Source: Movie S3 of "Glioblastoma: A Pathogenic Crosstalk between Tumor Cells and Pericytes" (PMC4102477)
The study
The authors use mouse xenografts, live brain slices and co-cultures on deformable silicone to study how human glioblastoma cells interact with pericytes, the contractile cells on the outer wall of brain capillaries.

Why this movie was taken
It shows the culture system with pericytes alone, no tumour cells added. Pericytes isolated from mouse brain were plated on a thin, flexible silicone sheet coated with human laminin and imaged about two days later. The image is a single grey panel of transmission DIC optics, with no fluorescent marker. In this assay, compression forces exerted by cells on the sheet show up as wrinkles. Coloured dashed lines, arrows and arrowheads were added by the authors: red arrows mark what they call nodes and red dashed lines the regions around them; yellow dashed lines outline internodes; a green dashed line approximates an anti-node. The annotations are not in every frame. Frames are 6 min 30 s apart, for about 1 h 30 min. No scale bar or clock is visible in the frames seen.

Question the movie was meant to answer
Do isolated brain pericytes deform the substrate, and how does any deformation vary across the field and over time?

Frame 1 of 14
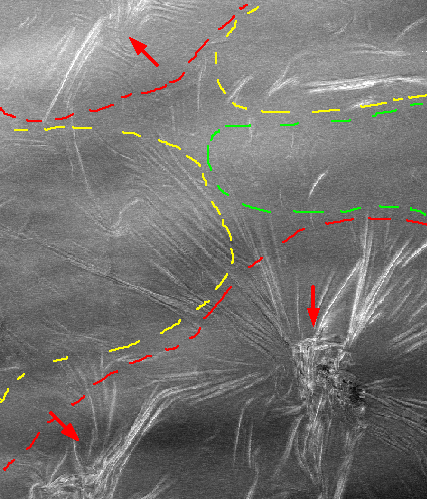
Brain pericytes sit on the outer wall of capillaries, and in other work they contract using actin and myosin, with α-smooth muscle actin detected in some of them (PMC5862523, mouse retina). Pulling through integrin adhesions, here presumably bound to the laminin coat, a cell drags the silicone inward. The sheet buckles where it is compressed, so wrinkles report cell force without any label. With no tumour cells present, the movie tests the pericytes' own contractility and whether it is steady or changing.

The pericytes have already loaded the sheet, and very unevenly. At the node in the lower right, the silicone is crumpled into a compact, tangled knot from which long folds fan outward, as expected when material is drawn toward a centre and squeezed around it. A second node, at the lower left, has its own crumpled knot and is linked toward the first by a bent bundle of folds, so their strain fields probably interact; a third lies near the top. The two internodes differ: one carries many fine, parallel folds, some pointing back to the strong node, while the upper one holds a few thick, strong folds. The anti-node is nearly smooth, with little compression beyond a short isolated fold. Individual cell outlines are hard to make out, so I cannot say whether a node is one strong pericyte or a cluster. One frame also cannot separate active pulling from held tension.

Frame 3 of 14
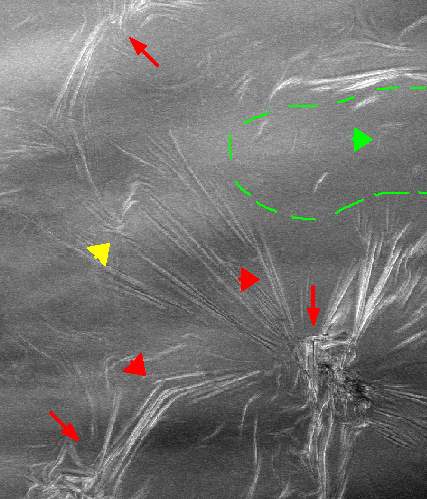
The pericytes are still actively adjusting their pull rather than just holding a fixed load: within about 13 minutes the strain around the strong node has been redistributed while its crumpled core keeps its form. In the internode beyond it, many fine parallel folds have given way to fewer, longer, better-defined ones running back to the node, and the kinked fold at their far end has sharpened. The change is already under way at the middle time point, a pace compatible with actomyosin adjustment. Compressed elastic sheets can also merge small wrinkles into deeper folds, so this need not mean a large rise in force or pericytes moving.

Remodelling is not confined to this node. Folds below the top node have bowed, and separate folds in the upper internode have joined into a nearly continuous ridge. The short anti-node fold loses about 30% of its length, so compression is already easing in the quietest region. The whole field also slides by about 1% of its width, but a common shift cannot make folds bow, join or shorten. Internode changes may come from local pericytes or from shifting pull at neighbouring nodes; unlabelled folds cannot distinguish these.

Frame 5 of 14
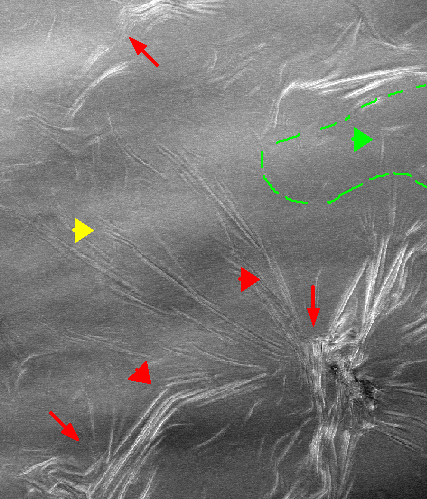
The pericytes now release compression in some places while keeping or redirecting it in others, so the load is dynamic in both directions. Below the top node, the long folds shorten and break up into a detached arc, although the crumpled patch at that node's centre becomes stronger. The kinked fold at the far end of the internode disappears, and several spokes of the strong node's fan vanish, most within the first 6.5 minutes, yet its crumpled core persists. Between the two lower nodes, a hooked fold gives way to folds aimed at the strong node, suggesting that tension there has shifted toward it.

The lower-left node gives way more deeply: its compact knot loosens into wavy, separate folds while the bent bundle beside it holds. The pericytes there have probably lost tension or adhesions at the centre, though the strong node's pull could also be stretching the knot open. At the top node, lost outlying adhesions or a turned pull explains the broken folds better than general relaxation, since its centre tightens. The anti-node's short fold finishes fading, while the ridge above it persists and its bent end extends.

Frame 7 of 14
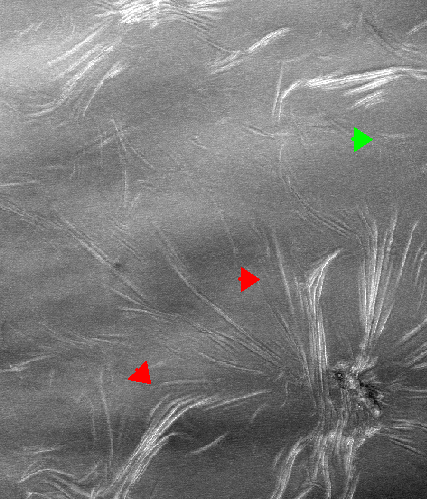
The pericytes change their pull at two nodes on different schedules. Below the top node, long folds return: the detached arc seen earlier is joined by several others, starting by the middle time point and strong by the end, and a separate bright fold forms beside them. The crumpled centre of that node keeps strengthening as they appear. Its pericytes therefore seem to have kept their hold and regained pull along their outer lines, rather than relaxing and starting again.

The strong node barely changes at first, then reorganises within a single 6.5-minute step. The tangled upper edge of its knot opens into long, straight folds, while the dark core keeps its place relative to its surroundings. So abrupt a change suggests that a pericyte let go of an adhesion or lost tension there, leaving the remaining pull to gather the sheet along a new axis; a buckled sheet snapping into another pattern could look similar. The lower-left node goes on unravelling, its last crumples replaced by smooth arcs. Several internode folds weaken as a new curved fold enters the former anti-node, so low strain is not fixed to one place.

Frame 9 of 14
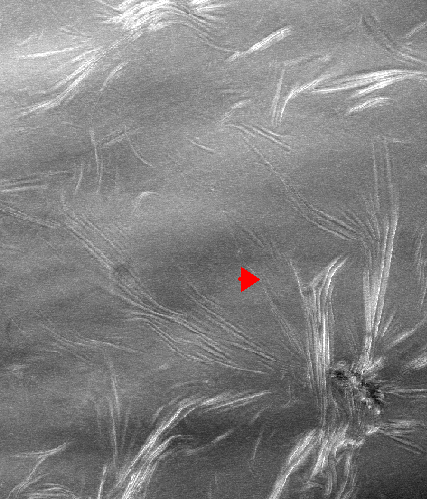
The pericytes now extend the strong node's pull into ground that was quiet before, without its core moving. The spread-out folds on the node's anti-node side draw together into a narrower bundle by the middle time point, then lengthen well into the former anti-node. The curved fold there also grows and multiplies, meeting this bundle. Radial folds form when silicone is drawn inward and squeezed sideways, so longer ones suggest stronger or better-aligned pull, although a pericyte beyond the bundle could contribute.

Toward the opposite internode, one dominant fold loses its outer end while several parallel folds appear beside it, partly reversing the earlier coarsening. Load is probably being shared along more lines there, rather than simply lost. At the top node, separate folds gather into a longer bundle and a new fold points another way. The bent bundle near the lower-left node largely persists, so stable tension coexists with local adjustment.

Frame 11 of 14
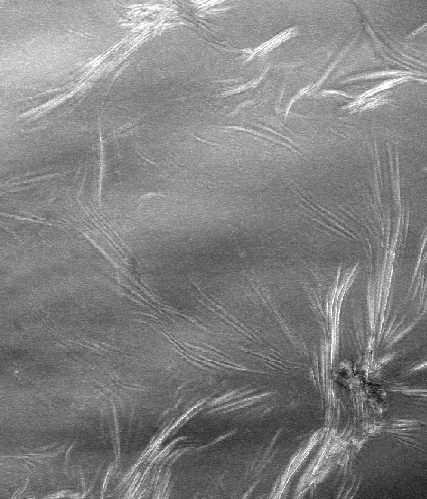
The pericytes shift the strain they had just spread into the former anti-node, losing it along one line and gaining it along another. Within the first 6.5 minutes the long curved fold there loses its outer half, leaving an inner set of folds that still joins the strong node's bundle. In the same step, a separate curved fold at the far margin of this region, just below the upper ridge, sharpens and lengthens before weakening a little. The bundle keeps its length, so the node is not simply relaxing; more likely the pull that shaped the first fold's far end dropped or turned. Beside the core, a forked bundle gives up one arm and becomes a single tighter one, again without the core changing much.

The top node strengthens along one axis: scattered folds on one side merge into a dense, long bundle as outlying ones fade, consistent with renewed contraction. In the upper internode, the ridge that had persisted breaks up, and a new branch links its bent end to a sharpening fold near the edge. A pulling cell beyond the field could explain this, though buckling could also switch branches. The bent bundle near the lower-left node still holds.

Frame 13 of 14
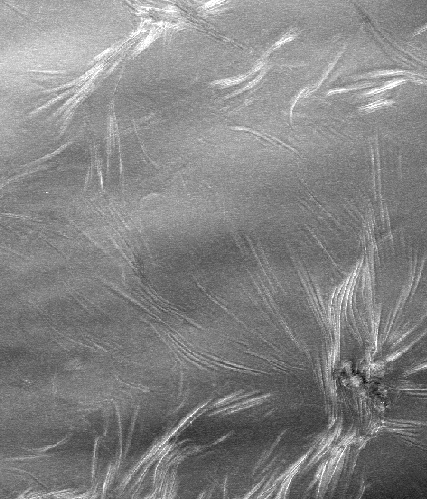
The pericytes around the strong node redirect their pull again, and two lines of strain that had been separate become coupled. The tight bundle beside the core opens into several folds by the middle time point. These then curve across to meet the longer bundle, whose outer part thins and breaks into offset pieces. Fine radial folds lengthen on the internode side, so compression is probably spreading over more directions rather than disappearing. The core again barely moves, which fits a persistent contractile anchor with changing adhesions or tension around it, although coupled buckling could also join the folds.

The top node's dense bundle shortens slightly and splays at its far end, suggesting that its recent tightening has partly eased. Its curved link to the neighbouring bright fold is lost in the second step, while that fold joins another into an S-shaped band. Below this node, one fold becomes several parallel ones. The bent bundle near the lower-left node still holds, so stable and shifting loads continue side by side.

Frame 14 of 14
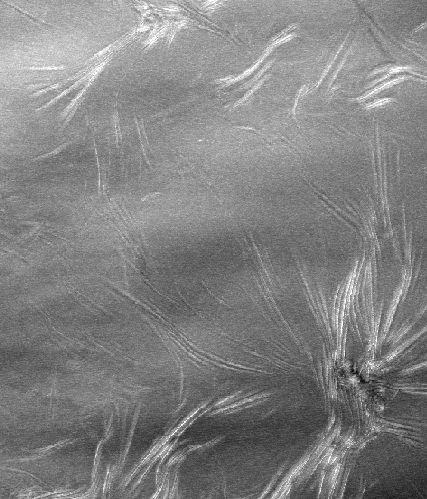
The pericytes keep redistributing load to the end, and the strong node again changes its lines of pull without giving up its position. The tight bundle that ran past the core on its internode side breaks into finer, weaker folds, while the folds above it now run more directly into the core. On the opposite side, a curved fold thickens, and farther out short folds align and reach the fan. One 6.5-minute step thus brings loss and gain around the same anchor, probably through local changes in actomyosin tension or adhesion, although coupled buckling could contribute.

The top node continues the easing seen last time: its bundle thins near the base and separates into distinct folds, and an outlying fold below it loses its outer half. The bent bundle near the lower-left node still holds. Without tumour cells, the pericytes therefore deform the sheet unevenly and change that deformation within minutes, with no common rhythm evident.

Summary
Brain pericytes grip the laminin coat, presumably through integrins, and pull with actomyosin. The silicone buckles where it is compressed, so folds report mechanical load. At 0 min, load was concentrated at three nodes, with fine folds in one internode, a few thick ones in the upper internode and a nearly smooth anti-node. By 13 min, many fine folds beyond the strong node had given way to fewer, longer ones, and the anti-node's short fold was shrinking; it had faded by 26 min. The lower-left node's compact knot loosened by 26 min and had become smooth arcs by 39 min. The top node's outer folds broke up by 26 min, returned by 39 min, formed a dense bundle by 65 min and partly eased by 84.5 min, while its crumpled centre strengthened until about 60 min. The strong node abruptly reorganised by 39 min, extended folds into the former anti-node by 52 min, lost part of that pattern by 65 min and redirected its lines through 84.5 min. Its dark core persisted, moving mainly with a slow common drift of the field (about 5% of its width in all), and the bent bundle toward the lower-left node kept its general course. Pericytes therefore seem to combine some lasting anchors with pull adjusted over minutes.

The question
Partly. Frame 1 already shows strong, uneven deformation without tumour cells: crumpled nodes, internodes that differ in fold strength and a nearly smooth anti-node. Frames 5, 7, 9, 11 and 14 show that the pattern changes within minutes, with local loss, return and redirection but no evident common rhythm. The drift cannot explain this, because folds appear, break and turn relative to their neighbours. Low strain is not fixed in place, since folds occupy the former anti-node by frame 9, and a node is not permanent, since the lower-left knot unravels. The movie does not show force magnitude, for which wrinkle length is only a qualitative guide (PMC9010416), nor which cell makes each fold, or whether a change reflects contraction, adhesion release or buckling. It is one field, with no cell-free sheet or myosin inhibition for comparison, so attributing the deformation to pericytes rests on the assay's design.

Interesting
1. The strong node's dark core hardly moves relative to its surroundings while its radial folds are repeatedly replaced. A stable contractile cell or cluster may keep its anchor while turning over peripheral adhesions. The persistence is clear, the mechanism uncertain. Image labelled actin, paxillin and nuclei with the wrinkles, then inhibit myosin.

2. The bent bundle outlasts the crumpled knot of the lower-left node it runs toward. The strong node's pull, or cells along the bundle, may hold it without that knot; a cell just beyond the field could also do so. Sure of the loosening and the bundle's persistence, unsure of what holds it. Laser-ablate the strong node and see whether the bundle relaxes.

3. The top node loses and regains its outer folds over tens of minutes while its centre keeps tightening. This could be adhesions lost and remade around a steady contractile centre, but neighbours' pull or buckling could produce it too. The reversal is clear; any cycle is a guess from one episode. Record for hours with calcium, adhesion and myosin reporters, using traction microscopy on a non-buckling gel.

